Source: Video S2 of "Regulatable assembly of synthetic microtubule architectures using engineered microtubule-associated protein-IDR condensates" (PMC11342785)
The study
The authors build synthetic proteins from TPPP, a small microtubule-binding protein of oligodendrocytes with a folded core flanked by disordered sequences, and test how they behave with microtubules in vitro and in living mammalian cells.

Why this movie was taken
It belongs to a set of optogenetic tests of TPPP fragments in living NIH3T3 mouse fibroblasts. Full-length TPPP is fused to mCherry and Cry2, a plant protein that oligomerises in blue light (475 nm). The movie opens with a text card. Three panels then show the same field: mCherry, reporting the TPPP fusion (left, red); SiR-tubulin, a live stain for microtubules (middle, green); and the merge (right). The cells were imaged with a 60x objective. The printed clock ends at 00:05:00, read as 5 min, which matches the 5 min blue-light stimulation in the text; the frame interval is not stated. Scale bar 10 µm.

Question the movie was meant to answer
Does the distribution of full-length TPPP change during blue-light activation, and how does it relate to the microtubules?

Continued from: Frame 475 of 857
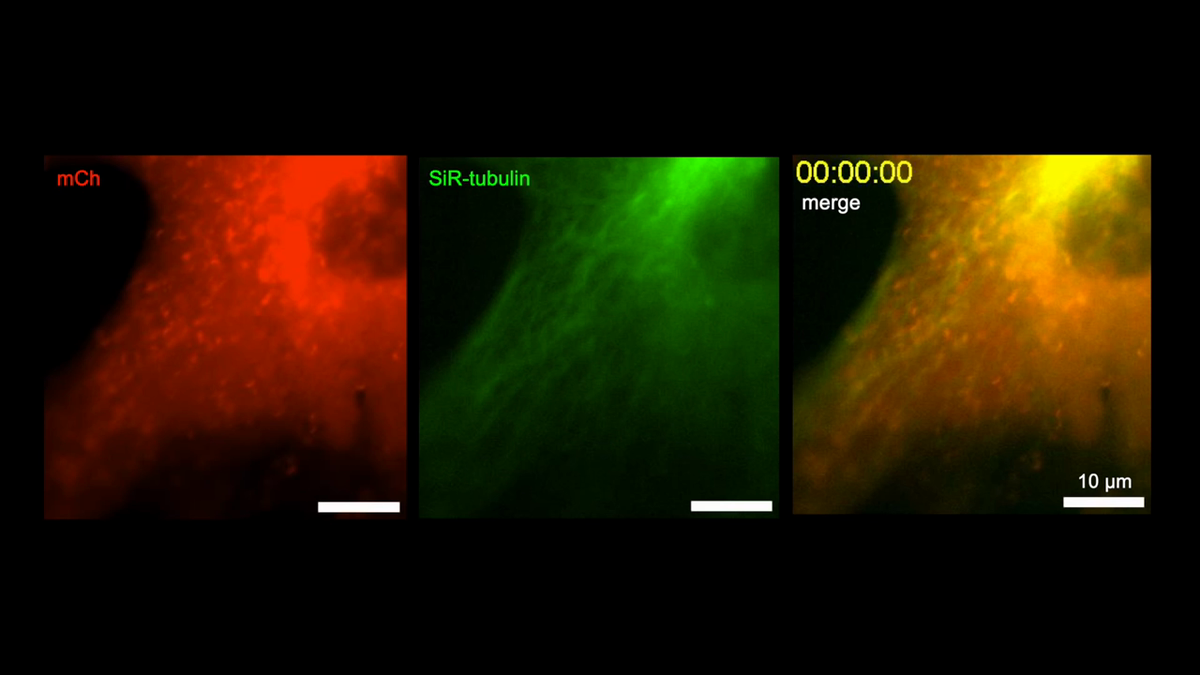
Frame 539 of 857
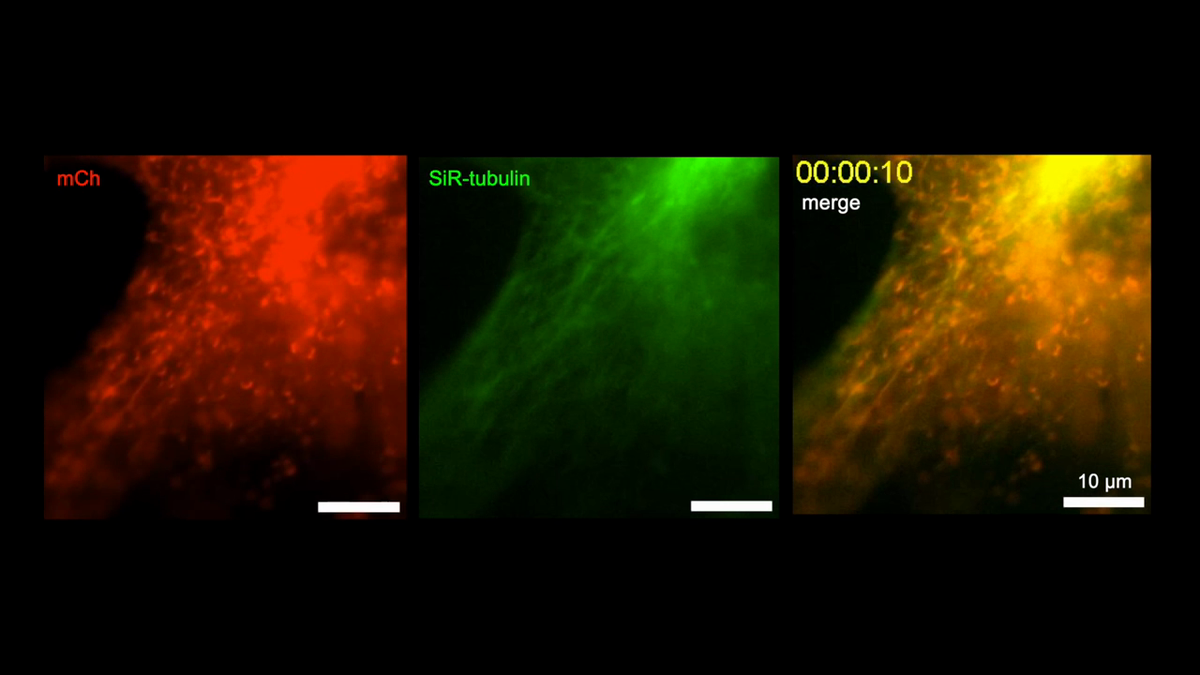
Blue light makes TPPP–mCherry–Cry2 condense throughout the cytoplasm within 10 s, and the enlarged view shows that this is more than growth of the existing seeds. Distinct clusters are nearly twice as many as the puncta at 0 s, and about a third stand where no punctum was visible, so many probably nucleated anew, grew from assemblies too small to see or moved in. Darker gaps open between them, most clearly near the concave cell edge, as expected if nearby free fusion is being drained into them.

The clusters take two forms. Toward the protrusion, beads line up and a few thin, nearly straight threads run parallel to the microtubules, the best sign so far that some TPPP assembles along them. Elsewhere, hooks and small ring-like shapes about 1–2 µm across curve more tightly than the neighbouring fibres; these could be TPPP on vesicle or organelle surfaces, or bent assemblies.

SiR-tubulin keeps the same fibre course without new bundles. It gains a faint signal where new clusters appear, hooks included, where it had little excess at 0 s. That could be tubulin collecting with TPPP, but in the sparse cytoplasm mCherry leakage would account for it. Clusters also cross the nuclear shadow, but out-of-focus cytoplasm could explain them.

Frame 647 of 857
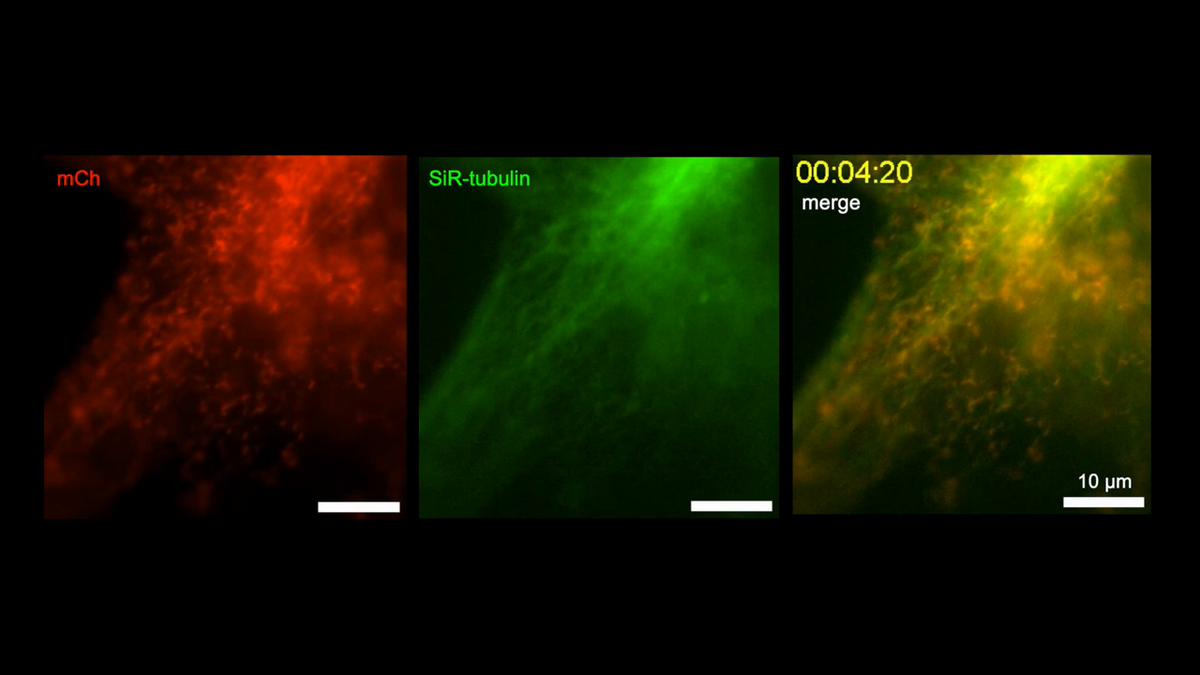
TPPP–mCherry–Cry2 finishes condensing within about the first minute, then stays clustered while mCherry dims. Most of the sharpening is over by 30–40 s; afterwards clusters and surroundings fade together, again favouring bleaching over dissolution. Individual clusters change position between time points, but no large aggregates form, so they are probably small, mobile assemblies that rarely fuse, or are kept apart by tethers to filaments or organelles.

As the saturated juxtanuclear signal fades, TPPP there resolves into beads and a few thin, straight threads, clearest from about 2 min. These run roughly along the radiating array, supporting microtubule attachment for some of the fusion. At the concave edge TPPP outlines a ring about 3–4 µm across by 4:20, as it would around a vesicle or vacuole.

SiR-tubulin fibres persist without clear new bundling, but they lose some of their parallel alignment and increasingly bend around rounded gaps. TPPP and tubulin patterns overlap modestly more than chance, and more so over time. The concave cell edge moves outward by roughly 2 µm together with the nucleus, away from the retracting slender process, so the cell body is probably shifting under unequal tension rather than bulging locally.

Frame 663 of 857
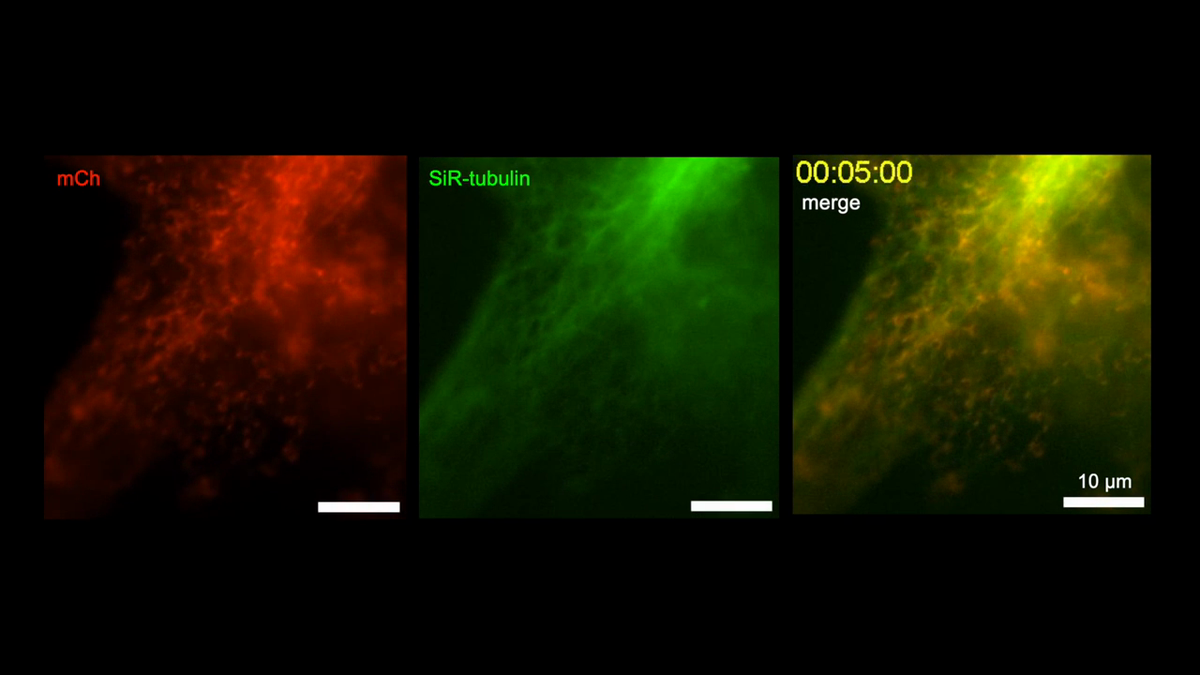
TPPP–mCherry–Cry2 holds its clustered state to the end of the 5 min stimulation. From 4:20 to 5:00, beads and hooks make only small, local position changes, without merging into large aggregates or returning to haze. Cry2 oligomers are probably being sustained by continuing light, with little free fusion left to recruit.

Between the juxtanuclear zone and the concave cell edge, SiR-tubulin forms a meshwork with rounded gaps, and TPPP beads and short threads form a partly connected mesh of their own. Some TPPP segments appear to follow the tubulin mesh, and the two patterns overlap more than offset copies do, even after allowing for some mCherry leakage. That strengthens the case for microtubule attachment here, although organelles excluding both proteins would force a similar match. Farther out, hooked clusters coincide with only a faint SiR-tubulin signal, whose origin is unsettled. The microtubules show no clear new bundling or loss.

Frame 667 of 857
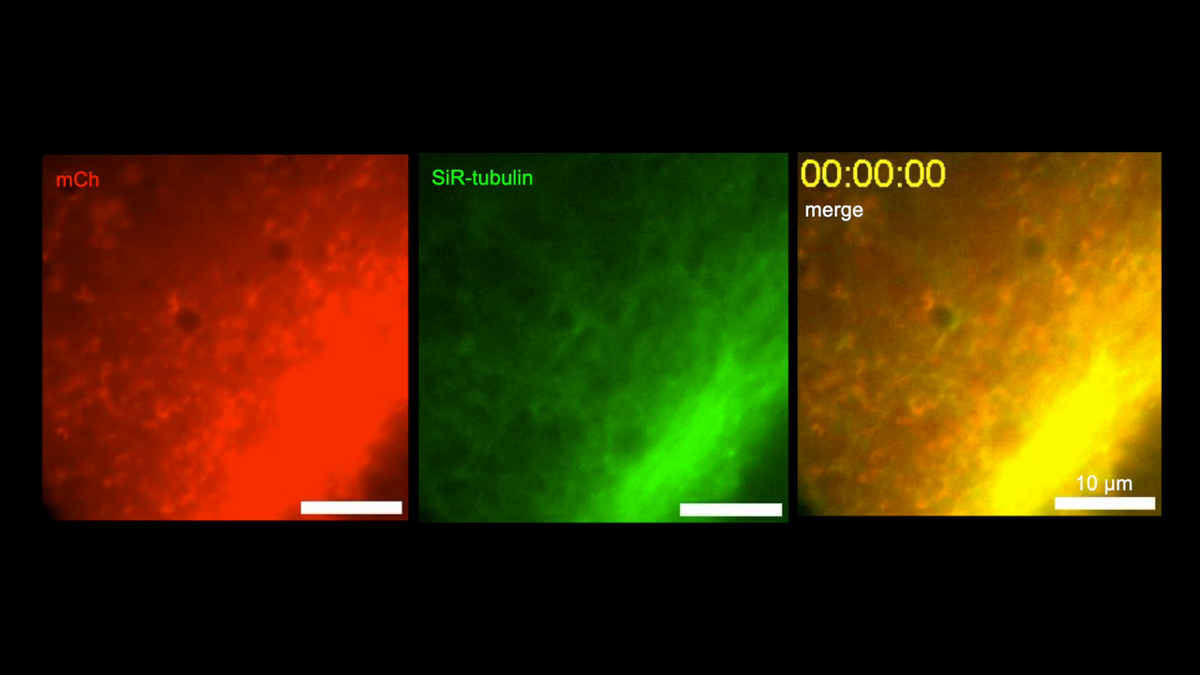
TPPP–mCherry–Cry2 is shown again before clustering: the clock returns to 0 s and the enlarged view moves to another stretch of cytoplasm, probably in the same fibroblast, flanking the dense tubulin zone. The returned haze is therefore not dark recovery. Puncta and short, bent threads already stand within the diffuse pool here too, so pre-existing assemblies are not confined to the region shown before. Whether they seed light-driven clusters must be judged from the next time points.

Two round bodies about 2 µm across exclude the fusion, as expected of vacuoles or large vesicles, and a TPPP spot lies beside one. Such a contact could be chance, but these bodies offer landmarks for telling local condensation from movement.

SiR-tubulin forms thick, roughly parallel fibres in the dense zone and a finer, fainter mesh outside it. Most TPPP spots lie in that sparser mesh, where tubulin signal is slightly raised under most of them, too weakly to separate binding from mCherry leakage. mCherry saturation hides any binding in the dense zone.

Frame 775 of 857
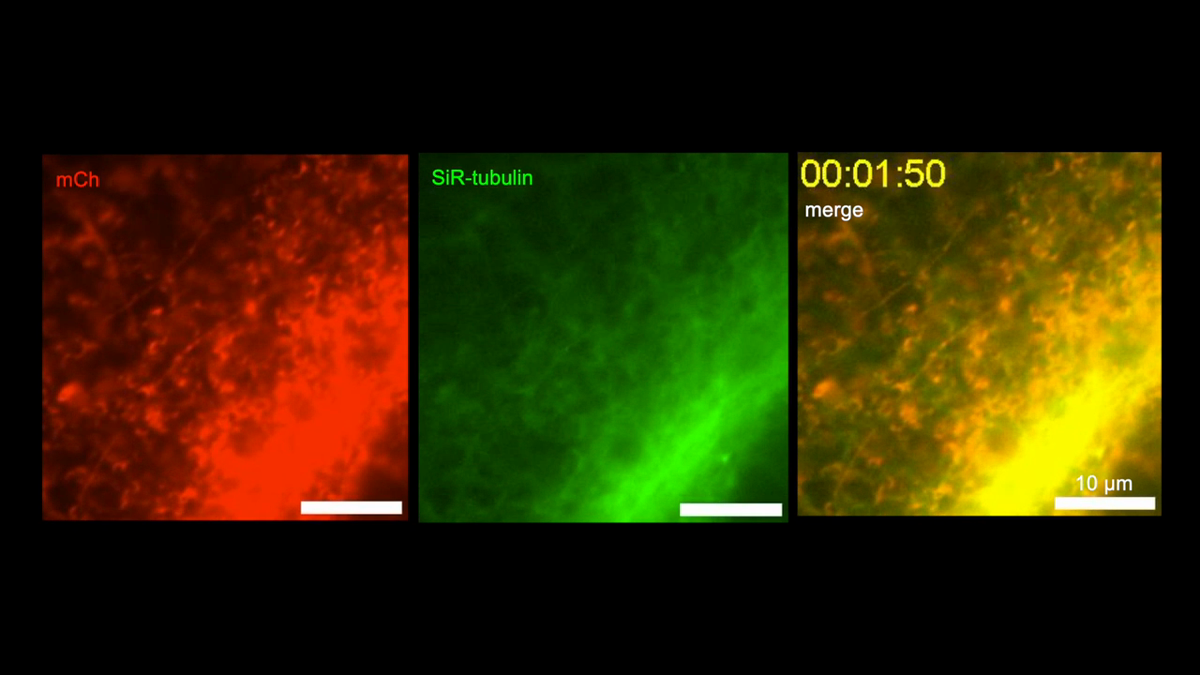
TPPP–mCherry–Cry2 condenses here as it did in the other region: by 10 s much of the haze has drained into beads, hooks and small rings, the gain is nearly complete by 30 s, and afterwards the clusters mostly shift locally without forming large aggregates. They are two to three times as many as the 0 s puncta, so many probably arose anew or from unseen seeds. At 10 s dark gaps about where the two vacuole-like bodies lay are bordered by TPPP clusters; their outlines are then lost as the haze drains, so they cannot serve as lasting landmarks. TPPP on vacuole surfaces would explain such borders, but crowding around them would look the same.

TPPP also marks thin, nearly straight threads, the longest about 17 µm. It is visible faintly at 10 s and clearly by 30 s, persists to 1:50 and looks beaded by 1:10. It runs roughly parallel to the dense microtubules, suggesting that TPPP decorates one or a few filaments, although SiR-tubulin shows no clear matching fibre and another linear structure remains possible.

As the saturated mCherry zone recedes, a round gap emerges that matches a gap in SiR-tubulin, probably an organelle excluding both. The dense tubulin zone persists without clear new bundling.

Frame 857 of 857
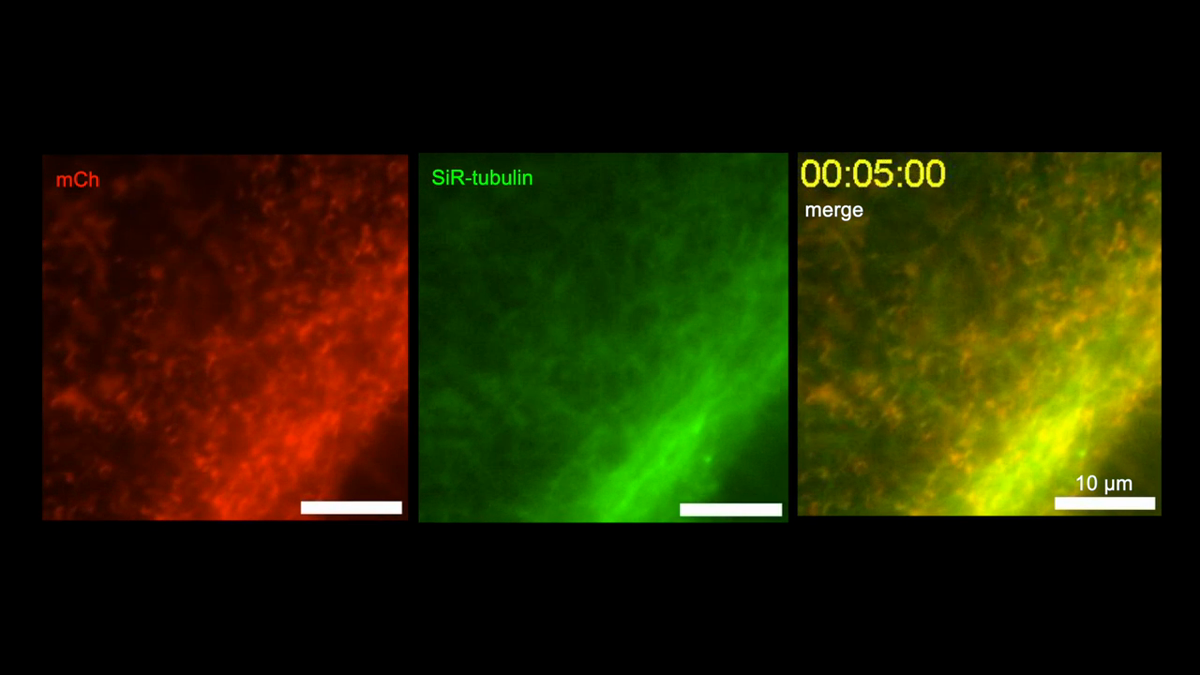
TPPP–mCherry–Cry2 stays condensed through the rest of the stimulation: beads and hooks shift locally from 1:50 to 5:00, without merging into large aggregates or returning to an even haze. mCherry again fades across the cytoplasm, most simply by bleaching.

The long straight TPPP thread remains distinct for its local brightness until about 3:00; its part nearer the dense tubulin zone's clusters is lost first, and a short remnant can be followed to about 3:40. General dimming explains much of its fading, but the partial loss suggests that it also left focus, shed TPPP or disassembled. Over minutes it is therefore modest evidence for decoration of a filament.

In the dense tubulin zone, lifting saturation uncovers mottled TPPP and short streaks running roughly along the fibres, consistent with microtubule association, although cell thickness also contributes. The round gap there becomes hard to follow, probably as the organelle moves or focus changes. SiR-tubulin fibres persist without clear new bundling.

Overall, TPPP redistributes within seconds while the microtubule array remains. The TPPP pattern overlaps the tubulin pattern modestly more than chance, so some clusters probably use microtubules as a scaffold; for many hooks the faint tubulin signal beneath them may be only mCherry leakage.

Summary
TPPP normally binds and bundles microtubules in oligodendrocytes. Here Cry2 adds a light switch: blue light makes the fusion oligomerise, so weak TPPP–TPPP and TPPP–tubulin contacts can add up. The movie shows what appears to be one fibroblast, replayed as a merge, as separate channels and as two enlarged regions.

At 0 s the fusion fills the cytoplasm as haze, already dotted with puncta and short rods. By 10 s many more beads and hooks have appeared throughout the cytoplasm and the haze has thinned. Most condensation is complete by about 30–40 s, probably because little free fusion remains. Clusters then shift locally until 5 min without forming large aggregates. mCherry fades by roughly half without the haze returning, which favours bleaching over dissolution.

The microtubules keep their dense juxtanuclear zone and radiating fibres, with no clear new bundling or loss, though fibres near the concave edge become less parallel and more mesh-like. A corner protrusion draws in over the whole 5 min, and after about 2 min a slender process beside it retracts by at least 12 µm while the nucleus shifts 1–2 µm away from that side.

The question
Full-length TPPP clearly changes distribution: diffuse fusion becomes clusters within 10 s (frames 347 and 539, against the 0 s states in 475 and 667) and stays clustered to 5 min (471, 663, 857). In the companion movie S3, TPPP lacking its disordered tails, on the same Cry2, stays diffuse through the same stimulation, so Cry2 alone is not enough and the tails matter. That cell is a single example and its expression level is not matched.

Its relation to microtubules is only partly answered. Some beads and threads follow the fibres or their meshwork (539, 647, 663), and streaks run along the dense zone (857). SiR-tubulin is faintly raised under most clusters, far more often than at offset positions. Much of this changes in near-fixed proportion to mCherry, as leakage between channels would, but a modest overlap remains beyond that and grows with time. This fits the authors' caption that clusters condense on microtubules, without showing tubulin recruitment; dense fibres, organelles excluding both proteins and early saturation also produce overlap.

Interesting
1. Many clusters are hooks or rings about 1–2 µm across, one later ring reaches 3–4 µm, and a beaded arc lines the nuclear edge, partly present before the light. TPPP may assemble on vesicles, endoplasmic reticulum or other organelles; in oligodendrocytes it nucleates microtubules from Golgi outposts (PMC7540923). The shapes are clear; the membrane link is a guess. Co-imaging organelle markers, or correlative electron microscopy, would test it, and an mCherry-only channel control would settle the leakage.

2. Clusters rarely seem to fuse, despite crowding. They may be gel-like, or tethered to filaments or membranes. I am moderately sure of the lack of large aggregates, less of the cause. FRAP corrected for bleaching, faster tracking and nocodazole would help separate these; dark recovery would test reversibility.

3. One side of the cell contracts during the stimulation: the corner protrusion moves within the first minute, the slender process minutes later, and the nucleus and concave edge shift together. TPPP clustering might alter tension or adhesion, but light stress or ordinary motility is equally possible, and nothing before the light is shown. My confidence in a causal link is low. Compare illuminated Cry2-only cells and unlit TPPP cells, with and without myosin inhibition.

